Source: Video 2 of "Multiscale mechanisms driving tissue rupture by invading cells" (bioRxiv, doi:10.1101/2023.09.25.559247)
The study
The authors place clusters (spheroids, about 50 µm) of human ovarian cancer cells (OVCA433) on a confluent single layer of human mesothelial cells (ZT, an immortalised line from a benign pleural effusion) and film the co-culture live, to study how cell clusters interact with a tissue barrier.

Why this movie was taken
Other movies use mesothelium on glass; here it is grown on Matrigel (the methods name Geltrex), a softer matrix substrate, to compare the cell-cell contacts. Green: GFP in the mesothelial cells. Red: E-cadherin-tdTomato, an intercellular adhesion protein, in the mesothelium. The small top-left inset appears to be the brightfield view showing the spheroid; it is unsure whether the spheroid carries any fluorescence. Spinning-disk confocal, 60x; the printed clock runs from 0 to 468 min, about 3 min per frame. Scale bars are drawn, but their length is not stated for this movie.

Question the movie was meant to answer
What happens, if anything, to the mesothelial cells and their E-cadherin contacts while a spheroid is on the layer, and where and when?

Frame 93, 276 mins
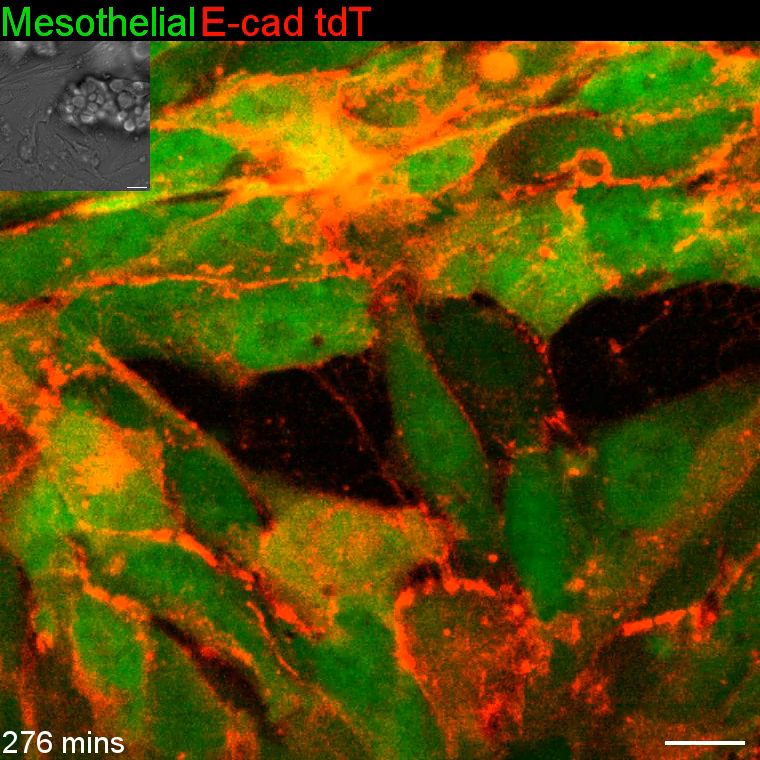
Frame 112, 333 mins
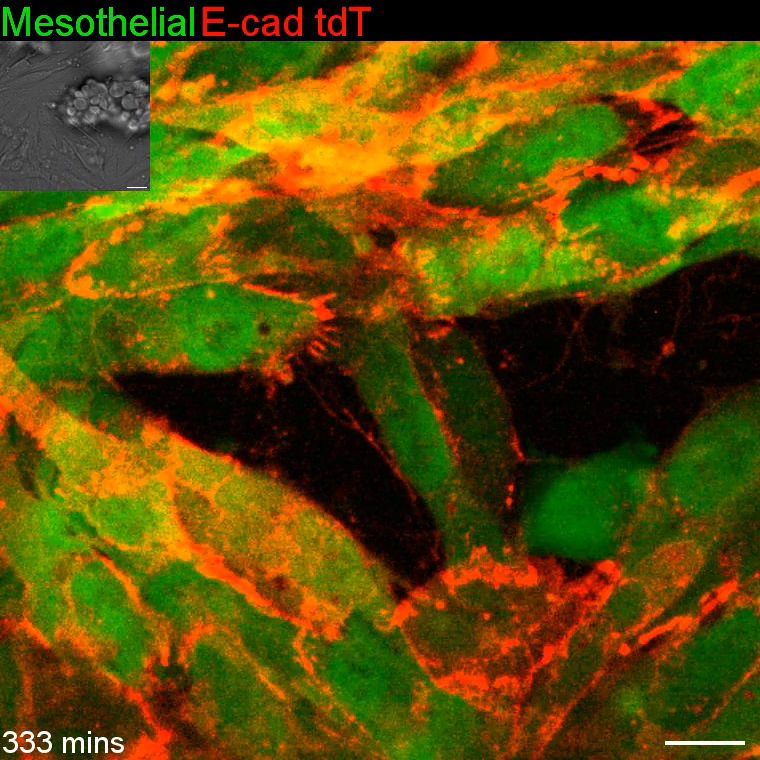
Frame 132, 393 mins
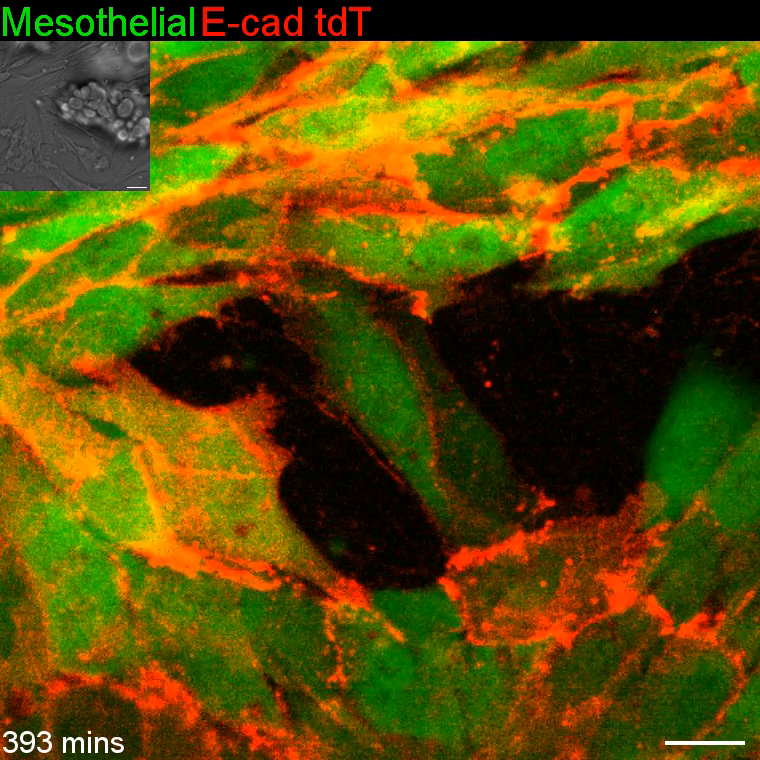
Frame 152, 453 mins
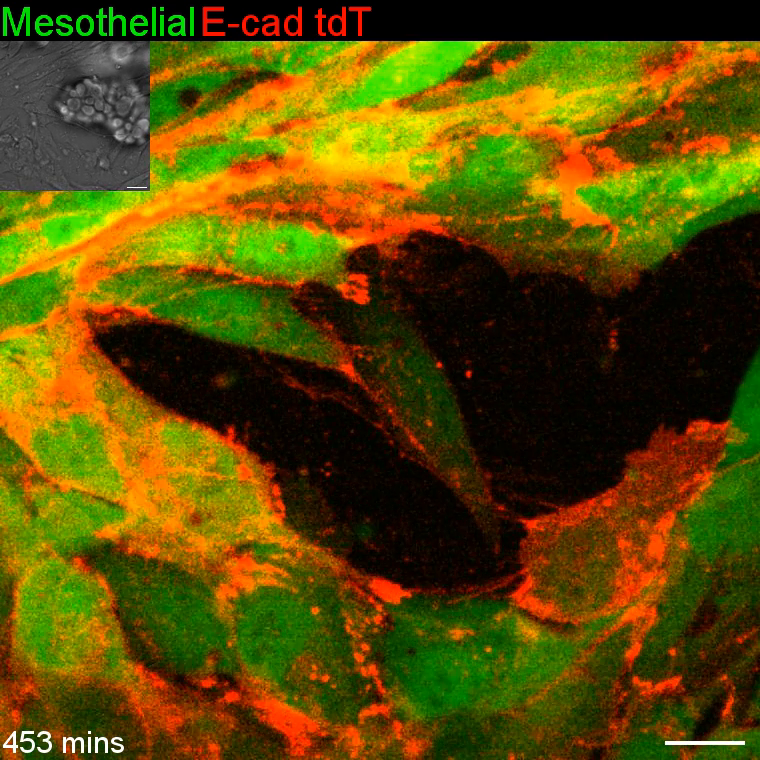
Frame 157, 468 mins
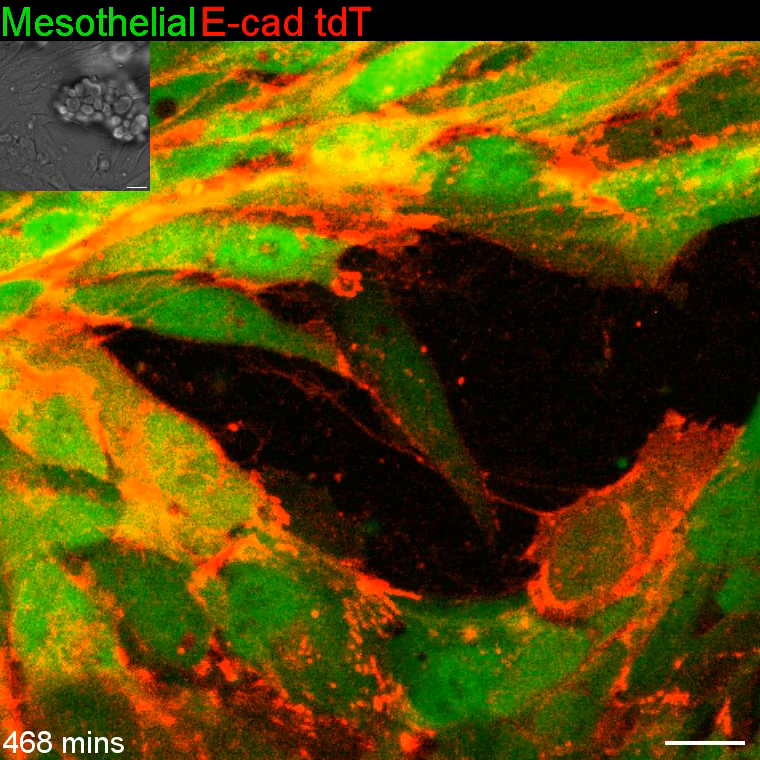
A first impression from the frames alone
A dense E-cadherin band breaks while a fainter cell contact holds. The band to the compact cell is still dense at 414 min and has a gap by 423 min. The finer line between the dim and spindle-shaped cells only partly splits and persists to the end. Reporter amount therefore does not predict durability here. Cadherin may accumulate in response to load, or the band may lack actin coupling. Variable reporter expression is an alternative.

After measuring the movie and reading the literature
Bright contact breaks, but faint one splits first
In one pair of contacts in a tearing cell layer, the one rich in labelled E-cadherin came apart, but part of the fainter one had begun to split about 15-18 minutes earlier and both kept a small link, so the movie cannot show that adhesion-protein amount fails to predict how long a contact lasts.

What is missing comes first: this is one pair of contacts in one movie. No survey of many borders was made, and force, actin, catenins and total E-cadherin were not imaged. Neither 'amount does not predict durability' nor its opposite can be tested here.

The first reader saw a dense E-cadherin band fail while a fainter contact held. Half of that stands. The compact, strongly red cell does lose its broad contact with the bridge between 420 and 423 min, and no repeated frame, brightness step or stage jump explains it. But the contact was already narrowing: 62 traced pixels at 387 min, 43 at 405, 7 at 420, not strictly monotonic. Thin red strands remain afterwards, one clear at 462-468 min; all 8 frames scored, 143-155, exceed the same search in empty area.

The fine line began to split first. In the stretch scored, its red ridge is about 60-80 grey levels to 396 min, then 22 by 405 min, when a dark gap is visible. The spindle cell thins to a tether, withdraws its tail and ends touching the dim cell over a short upper stretch. The reader was right that the split is partial and that some contact lasts. The error is in the order, and in treating the other contact as wholly lost.

Some measurements do not help this reading. The ridge partly returns at 414-417 min; the green valley was fairly deep even while the border was whole; and a row count missed the split, though it also missed a gap plain to the eye.

Brightness is a poor measure. The compact cell's edge is bright even beside empty substrate, about 160 against about 200 at the contact, with up to 43% of contact pixels saturated. The construct accompanies E-cadherin knockdown, so expression may differ between cells. Loads probably differ too, since the band lies across the bridge and the line along it (inference).

The best account is peeling under tension, at about 0.7. The paper describes the strands, cites this movie for them, and reports no dramatic E-cadherin reduction at intact contacts as rupture begins. I viewed Figs 1 and 2 and Supplementary Fig. 1. Nearest opened work, PMC11525174, reports contact shrinkage and peeling. What is left is one event's order, plus a saturated cadherin excess that came and went before release.

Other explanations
1) Reporter amount truly fails to predict durability (first reader). For: some dim-spindle contact is left at the end, while the broad dense contact is gone. Against: the faint line began to split first, and the dense contact kept strands; 1 pair, unequal load. About 0.1.
2) More cadherin means longer life. The order agrees (faint split first), but width, load and cell motion are uncontrolled; 1 pair is no test. About 0.15 to hold across many borders here; compatible with the best explanation.
3) Cadherin gathers in response to load. For: contact edge rises from 163-174 (frames 115-121, no excess over other edges at 115-118) to 210 at frame 128, while contact width falls. Against: then 208, 207, 205, 201, 198, 201, 194, 187 to frame 139, falling as it narrows further, and 145, 142 at 140-141; saturation and folded membrane could give the same. About 0.15 as a contributor.
4) Weak actin or catenin coupling in the band: no channel shows it; untested.
5) Overlapping membranes in one plane: cannot be excluded for the widths; does not explain the dark gap.

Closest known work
Nearest opened: PMC11525174 (passages), rupture of living cell monolayers. Same: contacts shrink across the stretch direction before cells part, cells appear to peel, and under calyculin E-cadherin loss never preceded cracks. Differs: suspended sheets, no spheroid, no bright/faint pair; E-cadherin left the surface after rupture, while here the compact edge stays bright. PMC8694416 (opened, passages): doublet separation force is mostly dissipative rather than static adhesion energy, and effects did not follow small expression differences; engineered doublets, direct force. PMC6481720 (abstract only): stretch recruits junction proteins in doublets. PMC6269467 (abstract only): force-dependent alpha-catenin-actin binding. Left as new: only this one pair's order of splitting on a Matrigel-grown mesothelium, with no general claim.

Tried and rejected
Tracing the compact edge from inside the cell stopped within the cell and showed no contact excess (e.g. 123 against 125 at frame 130); replaced by tracing from outside. The row count of dim-spindle contact did not show the split and scored 87 of 98 rows as contact at frame 142 beside a visible gap; rejected for failing its positive check. First strand path had wandering starts, no control and one path minimum of 12 at frame 141; replaced by a check, itself incomplete after frame 155. No many-border survey was made.

